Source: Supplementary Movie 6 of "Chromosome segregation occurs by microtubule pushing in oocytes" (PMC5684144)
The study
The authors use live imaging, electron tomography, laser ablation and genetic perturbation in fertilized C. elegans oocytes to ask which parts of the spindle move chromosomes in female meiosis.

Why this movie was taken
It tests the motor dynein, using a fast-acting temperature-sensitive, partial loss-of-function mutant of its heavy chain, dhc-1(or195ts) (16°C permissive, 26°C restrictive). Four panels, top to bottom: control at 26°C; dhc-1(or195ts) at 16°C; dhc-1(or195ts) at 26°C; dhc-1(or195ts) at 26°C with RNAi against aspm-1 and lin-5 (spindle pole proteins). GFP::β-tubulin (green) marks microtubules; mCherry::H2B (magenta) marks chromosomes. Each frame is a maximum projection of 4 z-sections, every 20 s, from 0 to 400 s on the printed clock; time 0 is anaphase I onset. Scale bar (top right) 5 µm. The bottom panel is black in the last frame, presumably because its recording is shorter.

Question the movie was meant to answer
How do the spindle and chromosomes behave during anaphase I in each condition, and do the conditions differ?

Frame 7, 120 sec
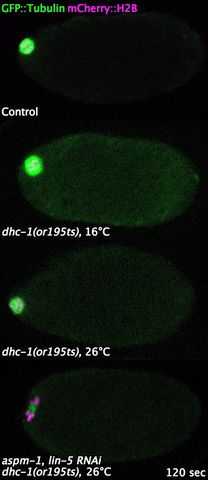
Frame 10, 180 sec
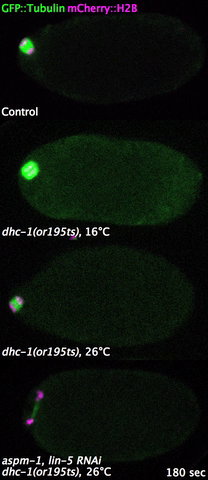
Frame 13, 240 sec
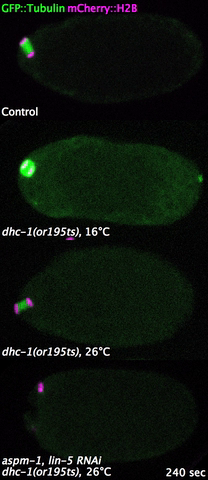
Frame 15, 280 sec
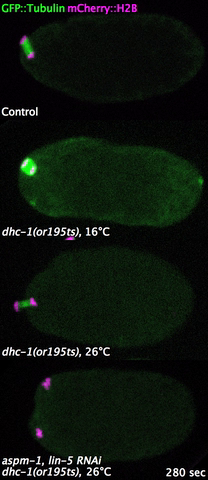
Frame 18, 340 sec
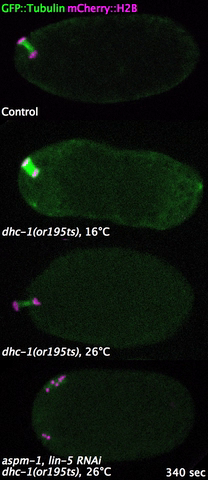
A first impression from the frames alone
Poleless chromosome masses separate at more than twice the control speed and do not slow when the tubulin link between them is lost. Seen: the masses move from about 5 µm apart at 120 s to over 14 µm at 280 s, roughly 3.5–4 µm per minute, against about 1.4 µm per minute for the control. The tubulin rod thins and is not distinct by about 240 s, yet the masses keep moving apart. Known: the antiparallel midzone is expected to drive anaphase B and also to limit its extent. Inference: two different engines could act in series, midzone sliding first and then cortical flow or furrow ingression carrying chromosomes attached near the cortex. Alternatively, ASPM-1, LIN-5 or dynein may normally brake midzone sliding, for example by bundling microtubules or anchoring poles. A very thin remaining link below detection is also possible.

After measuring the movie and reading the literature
Poleless chromosomes part faster, even after link fades
In one worm egg lacking full function of three spindle-pole proteins, the two chromosome groups separated about 2.5 times faster than in the control egg and went on moving apart for about a minute after the visible microtubule rod between them faded, for a reason this movie cannot settle.

What cannot be tested here comes first: no cut of the link, no cortical marker, no myosin depletion and no 3D data exist for this oocyte. The cause of the late movement is therefore open.

The observation itself holds, in one oocyte. The masses go from 4.2-4.4 µm apart at 120 s to 10.1 µm at 220 s and 14.0 µm at 280 s, about 3.5 µm/min, against at best 1.36 µm/min in the control. The middle of the tubulin rod is at background by 220 s (22 against 20). Separation continues at about 3.9 µm/min for the next minute, then falls to about 1.2 µm/min.

Three measurements weaken the second half. The lower mass leaves focus at 240-260 s and the view refocuses or rolls before 280 s. Green between the masses is slightly above its flank again at 280 s, so a hidden link remains possible. And movement does slow after 280 s.

A deep surface fold lies between the masses at 220-260 s and is gone by 300 s. Surface movement carrying nearby chromosomes is my leading guess, about 40%. The path along the outline stays level or falls at 240-280 s, as unfolding predicts, but that relies on one poorly focused frame; over 220-280 s the path rises, and in another oocyte it rises with distance. Simple unfolding is thus not supported.

Elsewhere, 4 of 4 pole-depleted oocytes separate faster than control while linked, but only 1.4-1.5-fold. Movement after the link fades is seen in 1 of 2 testable oocytes: yes in aspm-1+lin-5, no in aspm-1+dhc-1, where masses approach; aspm-1 keeps its link. Including the main oocyte that is 2 of 3.

The speed half is the source paper's central result, that poles act as brakes, plotted for this genotype in Fig. 4f though not significant at 180 s. Tracking there stopped when the spindle broke; the late state is visible only in Fig. 4e stills. Supplementary Figs. 2 and 3 add no post-break tracking. The nearest other paper, PMC10775986, reports fast, bending and breaking spindles with membrane invaginations after loss of midzone crosslinkers.

Verdict: real, half already published. What is left is an unplotted late movement, inconsistent between oocytes, with an ordinary explanation likely.

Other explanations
For stage 2:
1. A thin or out-of-focus link persists and pushing continues (about 25%). For: remnant at 220 s; green between masses above flank again at 280 s; few z-sections. Against: mid-link at background at 220 and 240 s; a fold lies between the masses.
2. Projection or rolling: 3D separation slowed earlier (about 20%). For: lower mass lost at 240-260 s, focus and brightness jump at 280 s. Against: the upper mass, sharp throughout, moves from row 391.7 to 383.0 and column 39.1 to 46.5 at 220-280 s; egg centre row steady at 402.6-402.8.
3. Residual dynein or new meiosis II microtubules pull outwards (about 10%). For: the dhc-1 allele is partial; tubulin gathers on masses from 280 s. Against: gathering follows most of the movement; dynein::GFP is near zero around chromosomes at 240-360 s after aspm-1+lin-5 RNAi.
Other or mixed causes about 5%.
For stage 1: temperature alone is rejected, as the 26°C control reaches 1.36 and dhc-1 at 26°C 1.58 µm/min. It may contribute to the excess over the Movie 3 oocytes. Example choice may too: the Fig. 4f mean is 6.3 µm at 180 s, this oocyte 7.7.

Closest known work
PMC5684144 (source, opened): same oocyte type, faster separation, brake idea; left over is only movement after the visible break. PMC10775986 (opened, passages; nearest other paper): loss of BMK-1 with SPD-1 or KLP-19 gives faster anaphase B, spindles that bend or break, myosin-dependent bending correlated with membrane invaginations, and both chromosome sets expelled; differs in genes (midzone crosslinkers, not poles), and separation after breakage is not measured in the passages read. PMC10569601 (opened, passages): spindle-associated furrows and shallow ingressions in anaphase B, deeper when microtubules are reduced; no such chromosome tracking in passages read. PMC11042349 (opened, passages): RAN-3 depletion speeds anaphase I, first polar body often fails. PMC7577052 (anaphase pulling forces) could not be opened, so it may contain closer data.

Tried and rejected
My first draft said the outline-path test favoured surface unfolding; the repeat showed the path rising over 220-280 s and in the aspm-1+lin-5 oocyte, so that is withdrawn as support. I had also counted the aspm-1 oocyte as suggestive of post-link movement; its link is still present at 400 s (64-46 mid-axis), so it is dropped. Automatic tracking first locked on the white label text and was redone. The 240-260 s values and the slope of 9.59 µm/min for the bottom panel, and the aspm-1+lin-5 slope of 3.25 µm/min spanning a failed frame, are discarded. In the aspm-1+lin-5 oocyte the upper mass also dims at 340 s (peak 52), so focus change affects it too. Outline path at 320-340 s in the bottom panel is unreliable because of the printed label. Whole-egg drift rejected: masses are compared with each other. Temperature alone rejected.

